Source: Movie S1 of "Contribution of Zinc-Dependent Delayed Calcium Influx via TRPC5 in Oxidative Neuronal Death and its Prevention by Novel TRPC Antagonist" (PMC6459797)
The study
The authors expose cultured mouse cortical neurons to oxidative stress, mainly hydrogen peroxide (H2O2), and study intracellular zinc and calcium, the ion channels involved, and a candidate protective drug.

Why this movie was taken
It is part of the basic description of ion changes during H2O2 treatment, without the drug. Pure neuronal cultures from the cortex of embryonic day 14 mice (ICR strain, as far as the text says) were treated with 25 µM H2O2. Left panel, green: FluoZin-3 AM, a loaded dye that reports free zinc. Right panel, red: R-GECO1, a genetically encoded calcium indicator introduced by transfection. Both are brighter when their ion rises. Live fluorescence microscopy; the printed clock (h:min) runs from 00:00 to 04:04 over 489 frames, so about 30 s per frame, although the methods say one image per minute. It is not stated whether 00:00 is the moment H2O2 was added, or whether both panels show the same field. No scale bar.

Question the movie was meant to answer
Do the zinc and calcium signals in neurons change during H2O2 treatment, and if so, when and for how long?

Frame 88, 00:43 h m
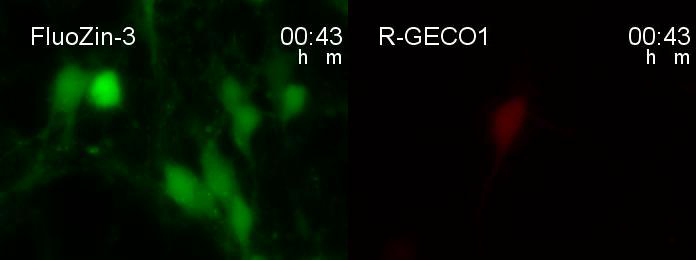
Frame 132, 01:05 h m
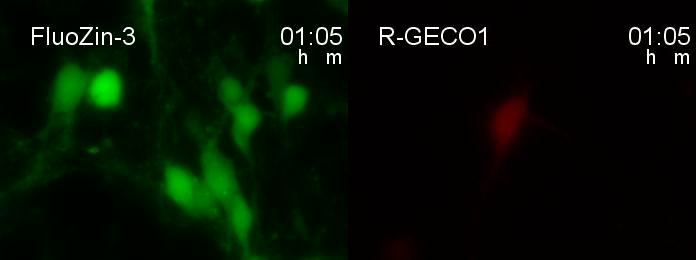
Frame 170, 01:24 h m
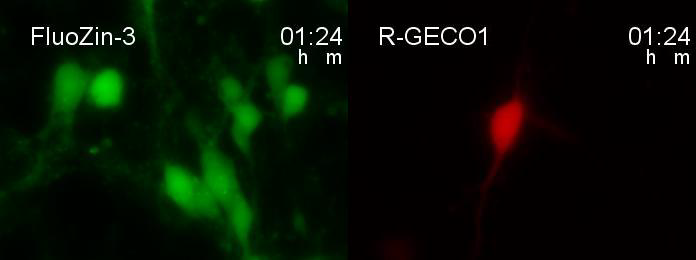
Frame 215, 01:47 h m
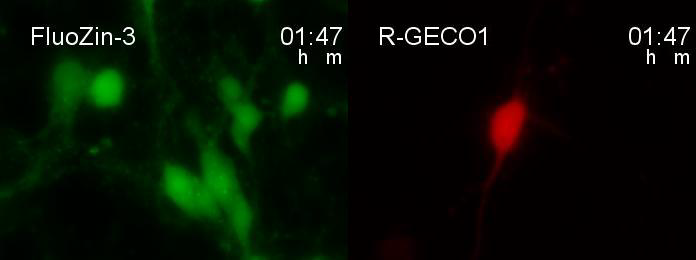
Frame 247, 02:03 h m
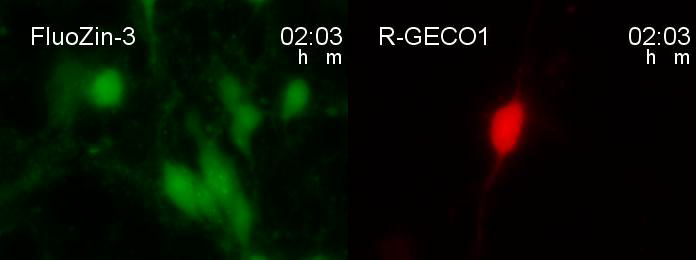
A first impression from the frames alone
The last neuron to load with zinc is the first to be lost, going from low zinc signal to disappearance in about half an hour. Seen: this soma stays dim for over an hour while its neighbours load, brightens strongly between about 01:16 and 01:38, and is gone by 01:44-01:47. The soma touching it stays sharp and bright. Other cells carried a higher FluoZin-3 signal for two to three hours without abrupt loss. Inference: in this cell the late zinc surge may be a terminal event, such as zinc release or entry after energy or membrane failure, while early slow zinc loading in the other cells may be a tolerated state. Onset and speed of the rise could then predict loss better than peak level. It is one cell, and detachment is possible.

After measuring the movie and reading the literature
Late zinc-loading neuron swells and goes dark
In one culture given hydrogen peroxide, 1 of 9 neurons loaded with zinc later than the rest, then swelled and lost its dye within about four minutes, probably because its membrane failed, but the other neuron that went dark had been the earliest to load, so loading time did not predict loss.

The deciding test, a death stain or zinc-insensitive dye, does not exist for this movie, and the two predictors proposed by the first reader came out against it.

What is seen, in 1 of 9 measured somata: the upper far-side neuron loads with zinc latest (half-rise at frame 149, others 59-82), peaks at frame 197, and drops from 90% to 10% between frames 204 and 212, about four minutes. It widens by about a fifth and blurs before dimming. A faint brightening moves outward around it and fades. It ends at 0.57 of its own starting brightness. The field neither shifts nor blurs then, the touching soma stays sharp, and 7 of 9 somata remain above 1.5 times their starting level.

Swelling and membrane failure with dye loss is the best account, at about 75%. Detachment remains possible: the centroid moves 5-7 pixels, and lift-off would also blur the edge.

Against the interpretation: 2 of 9 somata were lost, and the other, upper left, was the earliest loader. It began falling first and finished later. Late onset therefore does not predict loss here; the latest of nine would be among two lost cells by chance in 2 of 9 draws. Nor does speed: with the frame-88 step excluded, the lost soma rose at 2.2 units per minute against 2.2-7.1 in the persisting cells, and at 0.023 of its range per minute against 0.022-0.040. Part of its late brightening may be focus. Whether late zinc causes, follows or accompanies failure is untested.

An automatic search for abrupt loss also found two small late-peaking bodies that enlarge and are half gone 2.5 minutes before the soma. They may be swellings on its processes, but the path to the lower one loses no more signal than a path 6 pixels to the left, and the upper one shows no link. They are not counted as independent repeats.

The source paper averages the traces and shows a crop without this soma; Figures 2, 3 and 5 contain no single-cell loss. The nearest paper opened, PMC5732979, follows zinc for 30 minutes after H2O2 and counts death separately. What is left as new is a single example of late loading followed to dye loss, an ordinary way for a neuron to die. It carries a caution: where cells lose dye, as 2 of 9 seem to here, averaged FluoZin-3 decline is not only zinc returning to baseline.

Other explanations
1. Detachment or floating off (about 17%). For: 5-7 px centroid shift, blurring, outward brightening. Against: no track out of the field, shells within 26 px all fall afterwards, two bodies vanish nearly in place in the same minutes. 2. Focus change (about 2%). Against: stable registration and sharpness, sharp touching cell. 3. Zinc clearance or acid quenching with dye retained (about 4%). Against: below starting level in 4 min, whereas 7 somata decline over hours. 4. Field-wide disturbance (about 2%). For: three abrupt losses and the start of the upper-left decline cluster at frames 191-212. Against: no shift; 7 somata unaffected. 5. For the timing claim, chance: the latest of 9 loaders is among 2 lost cells with probability 2/9 (0.22) if timing is irrelevant, and the other lost cell is the earliest loader. This is the better account of 'late onset predicts loss'.

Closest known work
Nearest: PMC5732979 (passages opened): H2O2 raises FluoZin-3 in cultured hippocampal neurons, imaged live for 30 min, with PI death counts. Same: oxidant, dye, zinc linked to death. Left as new here: one neuron followed from late loading to swelling and dye loss at 1 h 40 min. 
PMC6459797 (opened; source): average zinc curve only. 
PMC4260752 (passages opened): FluoZin-3 time-lapse under oxygen-glucose deprivation and H2O2; delayed zinc tied to CA1 death, no single-cell lysis in the passages. 
PMC4304355 (passages opened): early but not late zinc chelation protects after CoCl2; snapshots at 30 min and 3 h. 
PMC2988061 (review, passages opened): H2O2, zinc-loaded lysosomes, lysosomal rupture, neuronal death. 
PMC13673091 (passages opened): single-neuron FluoZin-3 in slices; cells with accelerating fluorescence loss are withdrawn from analysis. 
PMC3427179 (passages opened): ischaemic membrane degradation in neurons; no zinc in the passages. 
PMC12862199 (passages opened): MPP+ raises zinc from 30 min; population level. 
Hwang 2008 (PMC6670692): not readable. 
Loss of trapped dye at membrane failure is established knowledge.

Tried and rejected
'Late onset predicts loss': came out against (latest and earliest loader both lost; chance of the latest being among them 0.22). 'Speed predicts loss': came out against (slow end of the survivors' range); my earlier 'slower than every survivor, absolute and normalised' was inflated by the frame-88 step and is withdrawn. 'Lost 98% of flux' is withdrawn as circular. Link to the lower body: not resolved from a neighbouring path. Focus, shift and repeated frames as cause of the loss: rejected (smallest frame difference 0.40). Calcium link: the red neuron's calcium climbs at about frames 160-176, 20-35 frames before the loss, but no matching green soma lies at its position, so target calcium is unknown.

